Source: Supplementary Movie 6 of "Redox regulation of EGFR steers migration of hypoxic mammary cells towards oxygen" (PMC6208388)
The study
The authors spot human mammary epithelial cells as a small round cluster in a culture well, then lay a glass coverslip over it so that the cells are confined in a thin layer of medium and their own respiration lowers the oxygen. They test how cells behave under this confinement and which signals are involved.

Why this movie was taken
It follows reactive oxygen species in live MCF10A cells expressing HyPer-3, a cytosolic hydrogen peroxide sensor. Each frame is the 488/405 nm excitation ratio after background removal, in pseudocolour (dark blue/purple low, orange to white high; bar labelled ROS level). Black is background. HyPer-3 is also sensitive to pH; the pH control probe is not shown here. One panel, part of one cluster with its edge towards the top, 10X objective. No drug treatment is mentioned. The printed clock runs from 0 to 480 min over 17 frames, so about 30 min apart; 0 min is probably the start of confinement. Scale bar 200 µm.

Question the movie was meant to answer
Does the HyPer-3 ratio change over time under confinement, and if so, where in the cluster and when?

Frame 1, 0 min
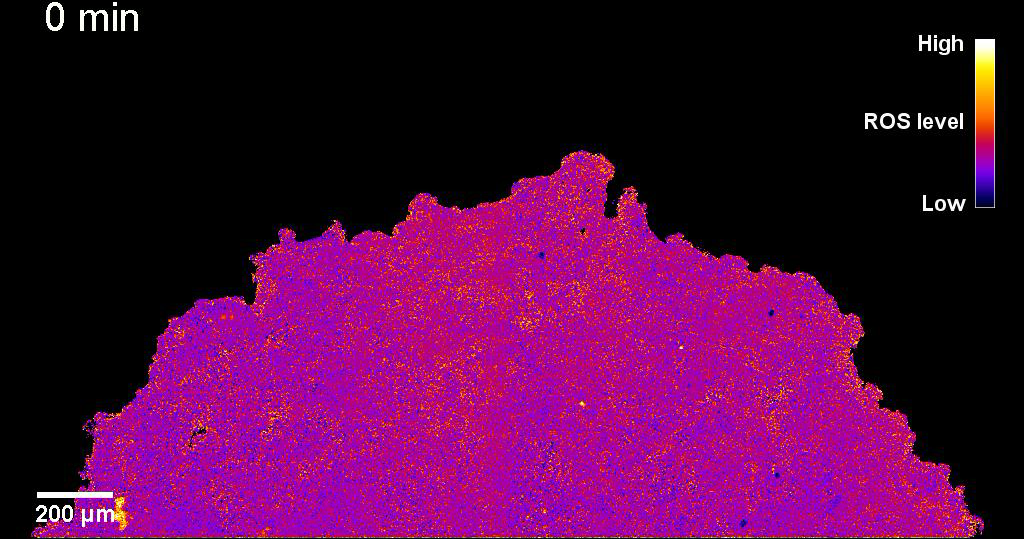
This is a sheet of MCF10A cells, non-tumour mammary epithelial cells that normally hold together through E-cadherin junctions and migrate collectively when they have free space. Their mitochondria consume oxygen, and mitochondria and NADPH oxidases produce superoxide that becomes hydrogen peroxide, which peroxiredoxins, catalase and glutathione peroxidases remove. HyPer-3 reports the cytosolic balance: peroxide forms a disulfide in its OxyR domain and raises the 488/405 ratio, and cellular thiol systems reverse it. A more alkaline cytosol also raises the ratio, and acidification lowers it.

Under the coverslip, oxygen should enter mainly from the open rim while every cell respires, so interior cells would probably become hypoxic first and most deeply. The movie tests whether peroxide follows that geography.

At 0 min the cluster shows no clear centre-to-edge pattern. Cells throughout the sheet share a low-to-middle ratio, suggesting similar redox states at the start. Scattered high pixels occur inside and along the margin, where thin cells and weak signal make the ratio noisy; the slightly higher middle than left flank may be uneven illumination. The sheet is nearly continuous, with only a few tiny gaps, and its scalloped margin carries short multicellular lobes, the most prominent beside a narrow cleft. Whether these are advancing cannot be judged yet.

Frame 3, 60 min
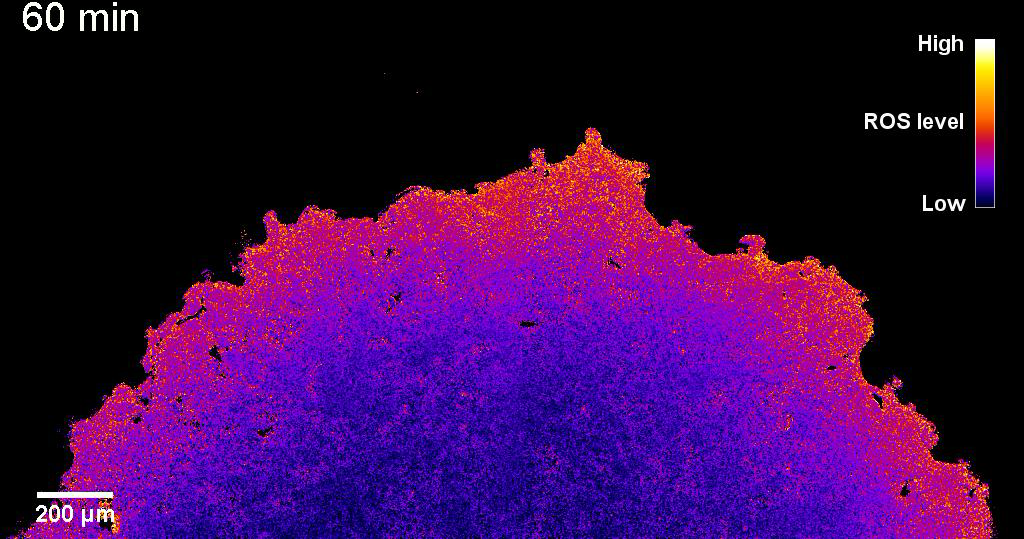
Within the first 30 min of confinement the sheet splits into two redox zones, and by 60 min this pattern has mostly held. Interior cells have fallen to roughly a third of their starting HyPer-3 level on the display scale, while cells in an outer band roughly 100 µm deep, thinner on the left flank, now sit above theirs. Between them lies a graded transition that is itself a few hundred micrometres wide. In the second half hour the outer band hardly widens, so the system may be near a balance.

This fits oxygen supply from the rim: interior cells probably consume what is available and have less oxygen to make superoxide and peroxide. Retained CO2 and lactate could also acidify them and lower the ratio, which this movie cannot exclude. The rim's rise needs more than preserved oxygen; increased peroxide production or a more alkaline cytosol are possibilities.

The margin has also moved outward by about 50 µm, most of it in the first 30 min, so spreading begins as soon as the gradient does. Its cleft has disappeared, and small gaps have opened mainly in the outer and intermediate zones, consistent with early spreading that stretches the sheet.

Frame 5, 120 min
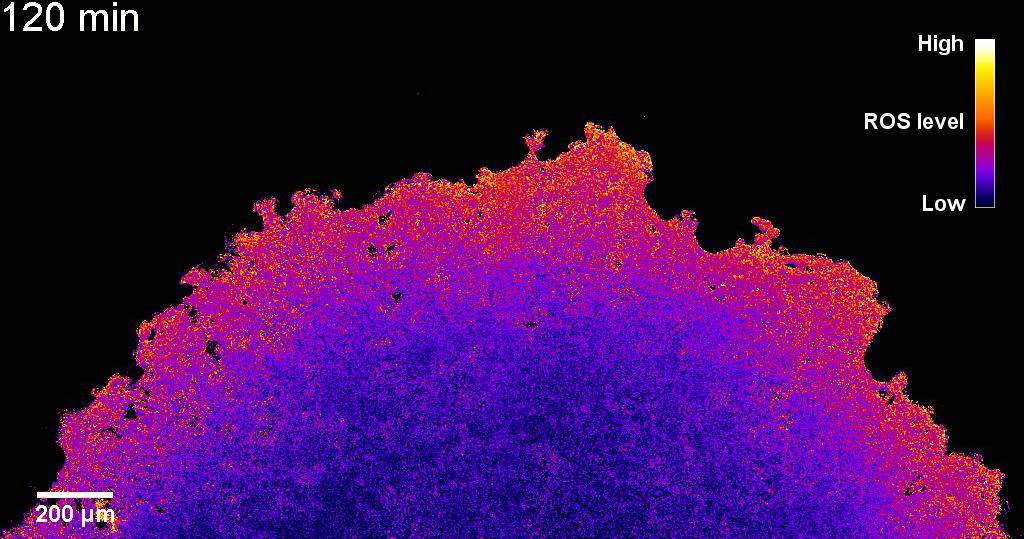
The outer cells keep a raised HyPer-3 ratio and their zone deepens by about 20–35 µm, most on the left flank, while the deep interior stays low. Most of that growth comes with the advancing edge: the inner boundary of the zone creeps inward by only about 10 µm, and cells around nearly fixed gaps in the upper sheet hardly change ratio. The left flank's band now matches the right flank's in depth, although its ratio remains lower, as it was at the start. Rim cells therefore seem to carry their state outward as they spread, with the supply and use of oxygen probably still close to balance at the boundary; a pH shift remains possible.

The margin advances unevenly, roughly 25–40 µm around the cluster. Small multicellular lobes extend, some on narrow stalks, while smooth concave bays lag, perhaps held by actomyosin tension. One right-flank lobe borders a gap that enlarges by 90 min and is mostly filled by 120 min. Other gaps enlarge or shrink, indicating local rearrangement rather than uniform stretching.

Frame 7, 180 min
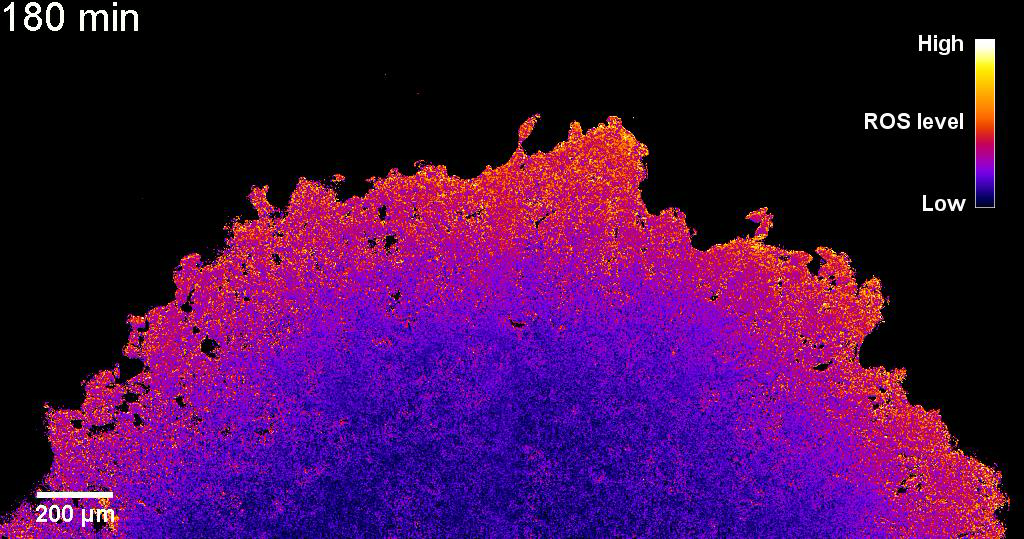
The outer epithelium is loosening as it spreads. Cells on both flanks advance by about 20–35 µm, once a sideways jump of the right half of the image is allowed for, while most of the top margin moves little. Gaps multiply on the left flank, and some lower ones enlarge into slits separated by thin cell bridges. One gap there is conspicuous at 150 min and narrows by 180 min, while a neighbouring bay becomes nearly enclosed, so cells are still rearranging and reconnecting. New openings appear on the right flank too. Edge cells are probably pulling outward faster than those behind can follow, straining E-cadherin junctions; very thin cells lost by background removal could exaggerate the gaps. At the top, a branched lobe becomes a slender body on a stalk, probably one or a few cells still tethered to the sheet.

The redox zones persist. The high-ratio band deepens by about 40–50 µm on both flanks and half that at the top, partly by its boundary creeping inward 15–25 µm, while the core remains low. This deepening accompanies spreading and loosening, consistent with reduced local oxygen demand, but cannot show whether peroxide drives the movement.

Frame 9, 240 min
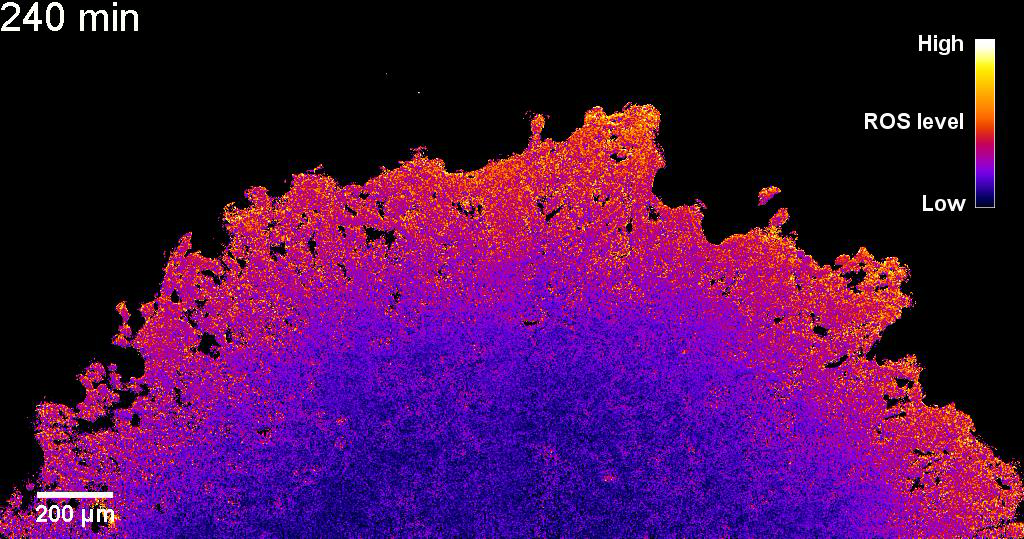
The epithelium keeps spreading on all sides. The right flank advances about 30 µm over much of its length and about 50 µm at its leading tip, against about 20–25 µm on the left. Its cohesion is weakening locally: a branched multicellular lobe stretches into a thin link, then splits, leaving one or a few cells apparently free of the sheet. A tether too thin to register is possible, so full detachment is not proven. The separated piece keeps a middle-to-high HyPer-3 ratio like the rim, suggesting that this state does not require continuous contact with the sheet. Nearby, neighbouring lobes meet across a notch and enclose gaps, so cells also rejoin.

Upper-left gaps multiply and enlarge, probably because outward traction exceeds what the junctions and following cells can accommodate. Around nearly stationary gaps in the upper intermediate zone, ratios rise slightly, so the outer state still creeps inward as well as travelling with the margin. The core stays low, consistent with sustained oxygen limitation or acidification.

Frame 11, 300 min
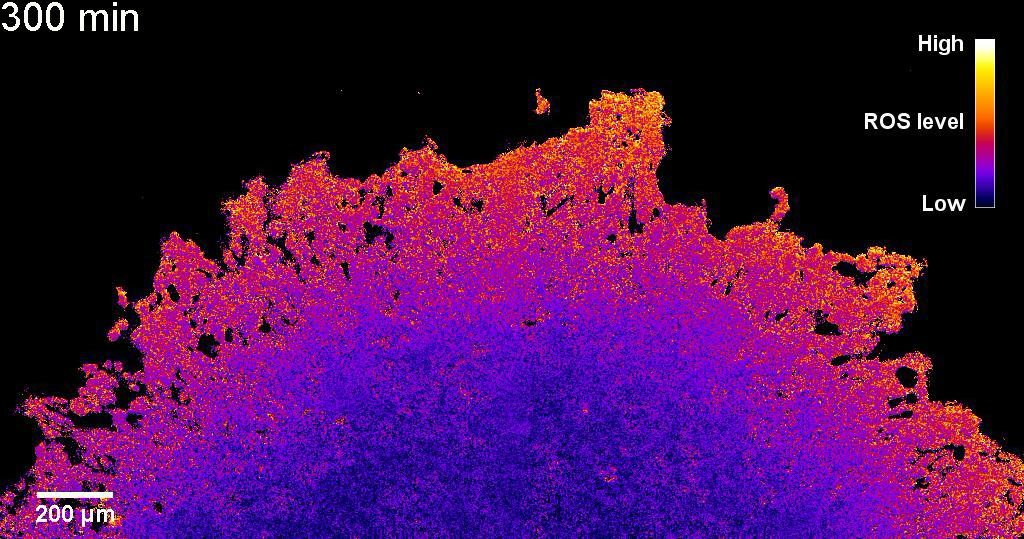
The rim cells keep spreading, and their contacts now both break and re-form. At the top, the stalked cell or small group pulls its tether thin by 270 min, then sits apart at 300 min with no visible link, while the tallest lobe beside it advances about 35–40 µm. On the left flank, two more small groups also come to lie apart from the margin. On the right flank, the piece that had looked free approaches the neighbouring lobe and is continuous with it by 300 min, so the earlier separation was either reversible or bridged by a tether too thin to register.

Behind the advancing edge, gaps enlarge on both flanks, and several upper ones become slits pointing outward, probably because outward traction stretches the sheet and opens weak junctions along that direction. Cells rounded around a right-flank gap partly enclose it by 270 min, and it then grows.

The redox zones persist: the rim stays high and the core low. The transition deepens only slightly around nearly fixed gaps, consistent with oxygen reaching a little farther through a thinning, looser outer sheet.

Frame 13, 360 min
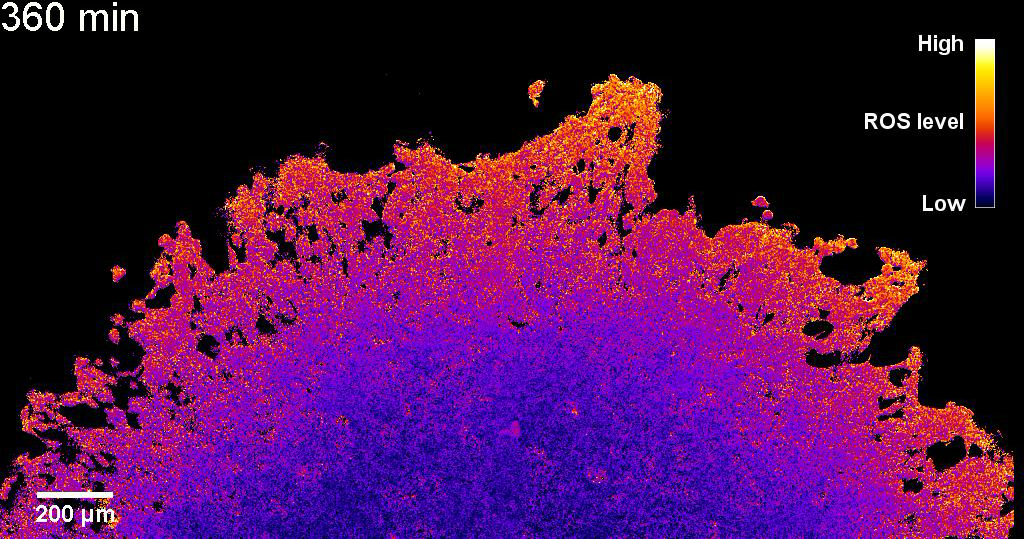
The outer epithelium loosens further, and its outward spread becomes very uneven. The tallest lobe advances about 40 µm and the right-flank tip about 35 µm, while the left flank slows to about 5–15 µm. The top cell or small group moves outward while staying apart for two more frames, supporting real separation.

On the right flank, the stalked lobe necks, then becomes two rounded bodies with a lower ratio than the rim beside them. Nearby, the cell bridge around a large gap rounds up and breaks, opening it to the outside. Contractile recoil after lost adhesion would fit both, though very thin links may be invisible. Slits multiply behind the upper margin.

The ratio rises further in the tallest lobe and around a nearly fixed gap at the inner transition. The deep core is still far below the rim, but it has begun to climb, regaining about an eighth of its initial fall. The gradient survives, while the interior may be less starved of oxygen as the outer sheet thins; relief of acidification, or slow drift of the sensor signal, would look the same.

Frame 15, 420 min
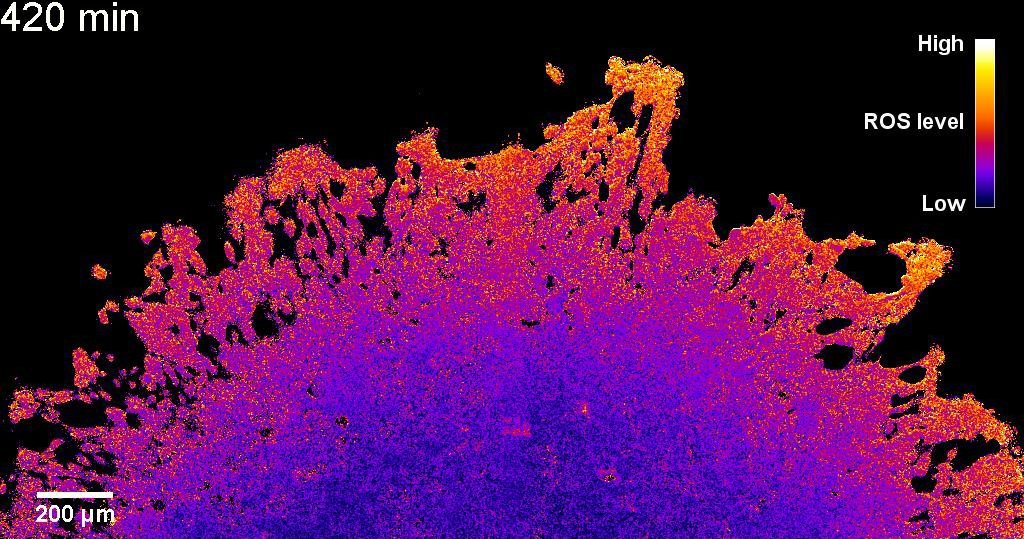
The outer epithelium is turning into a network of narrow multicellular strands, while its leading cells keep moving outward. The tallest lobe and the right-flank tip each advance roughly 45 µm, and a hole behind the tallest lobe's tip opens into long slits, leaving that tip connected by thin columns. Traction from the front probably stretches these links faster than cells behind can fill the space. The left flank still advances only about 10–15 µm but fragments strongly, with large multicellular pieces now lying apart or held by very thin links, and separate cells or small groups there and at the top move outward ahead of the sheet.

On the right flank, a growing lobe reaches the two rounded bodies and becomes continuous with them, so their separation was temporary or only apparent.

HyPer-3 remains highest in the advancing tips, and the ratio rises modestly around the nearly fixed gap at the inner transition. The core is still lowest but keeps climbing, and has now regained nearly a fifth of its initial fall. Loosening probably lets rim oxygen reach farther inward and lowers demand, although a pH change or sensor drift could contribute.

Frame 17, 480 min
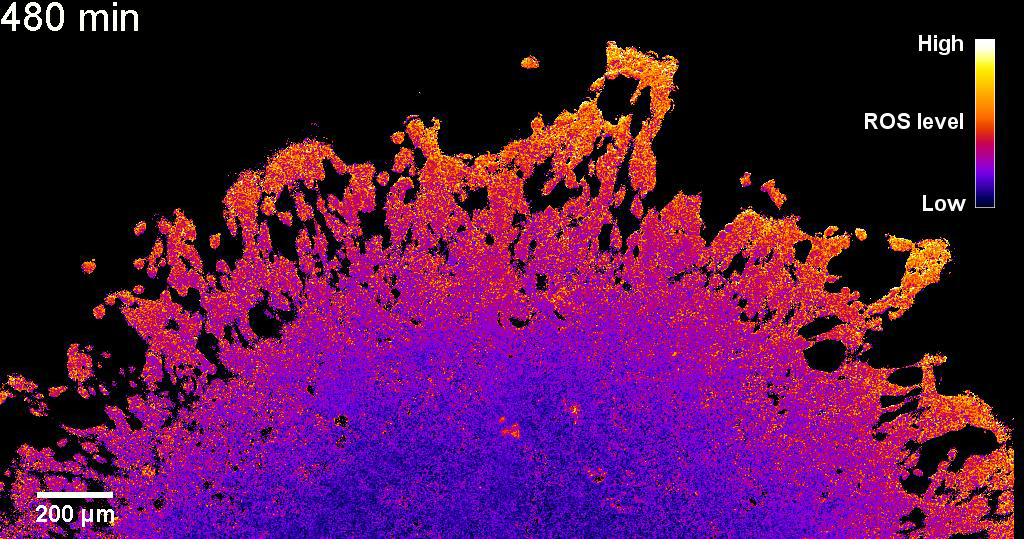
The outer epithelium is now breaking into strands and separate groups as its front keeps pulling away, and gaps grow from about a tenth to about a seventh of the sheet's outline. The tallest lobe's tip advances another 40 µm or so while one thin column snaps, leaving a spur hanging from the tip. The main column necks, and its base rounds up with little or no visible link to the sheet, as expected if rear contractility overcomes weakened junctions. On the right flank, a branched outgrowth arches by 450 min and is two apparently free pieces by 480 min, while the large loop's remaining arm thins. More single cells lie off the left flank, and the top group moves about 45 µm, partly sideways, so separated cells stay motile.

Small gaps now extend to the inner transition, where the HyPer-3 ratio rises again; the free pieces keep a rim-like ratio. Over eight hours, the gradient formed within 30 min, then its high zone deepened slowly as the sheet loosened. The core stayed lowest but in the later hours regained nearly a quarter of its initial fall, so its low state is not fixed. This fits rim-supplied oxygen reaching farther through a thinner sheet, but without the pH control, peroxide cannot be separated from pH, nor cause from consequence of dispersal.

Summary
MCF10A cells consume oxygen under the coverslip, and fresh oxygen should reach the cluster mainly from its rim. At 0 min the cells share a low-to-middle HyPer-3 ratio with no clear geography. Within 30 min the core falls to about a third of its starting level on the display scale, and a rim roughly 100 µm deep rises above it. This speed suits a change in metabolism or pH acting on sensor already in the cells. The two zones then persist for eight hours. The high zone deepens slowly to about 250 µm at the top and right, less on the fragmented left flank, and from about 300 min the core itself climbs, regaining nearly a quarter of its fall by 480 min.

The epithelium spreads and loosens at the same time. Its margin moves about 50 µm in the first hour, then slows in most places except a few leading lobes. Gaps grow throughout, from about 2% of the sheet's outline at 120 min to 5% at 300 min and 15% at 480 min, become outward-pointing slits, and leave strands, cell groups and single cells. The first small groups separate by 240–300 min, and some links break and re-form. Leading cells probably pull faster than their junctions and followers can accommodate. Loosening may lower local oxygen demand and let oxygen reach farther inward, which would explain the slow deepening and the core's late rise, but oxygen was not measured here.

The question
Yes, the ratio changes, in opposite directions by position. The 0 min frame is nearly uniform; by 30 min the core has dropped and the rim has risen, a pattern clear at 60 and 120 min. From 120 to 480 min the high zone extends outward with the spreading cells and also inward, shown by rising ratios around nearly fixed gaps. The deep core stays lowest but partly recovers after about 300 min, and the leading edge is highest from 30 min onward.

The movie answers where and when clearly for this cluster. It answers only partly whether peroxide changed, because the pH control is absent, slow sensor drift could add to the late rise, and this is one panel without an unconfined comparison. Related work on breast epithelial cells reports a ROS gradient overlapping the oxygen gradient [PMC9667613].

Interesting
1. Most gap area forms in the raised-ratio zone and reaches the inner transition late, apart from a few small early gaps, while the core stays largely closed. Peroxide could weaken junctions, or edge traction could open them independently. The overlap is clear, its cause is not. Test: image E-cadherin with HyPer-3 while scavenging peroxide or inhibiting contractility.

2. Most separated cells and groups keep a rim-like ratio, so local oxygen probably sets this state more than sheet contact. Moderately sure; two rounded bodies at 360 min read lower, and small objects give noisy ratios. Test: image an oxygen probe, or confine isolated cells at set oxygen levels.

3. A few isolated spots in the low core have raised ratios, some visible by 240–300 min and brighter by 480 min. One borders a small gap, and a straight-edged one near the join between two image tiles may be an artefact. The others could be stressed, dying or rounded cells escaping the local state. Low confidence. Test: higher-magnification imaging with death and mitosis markers, plus the pH control probe.

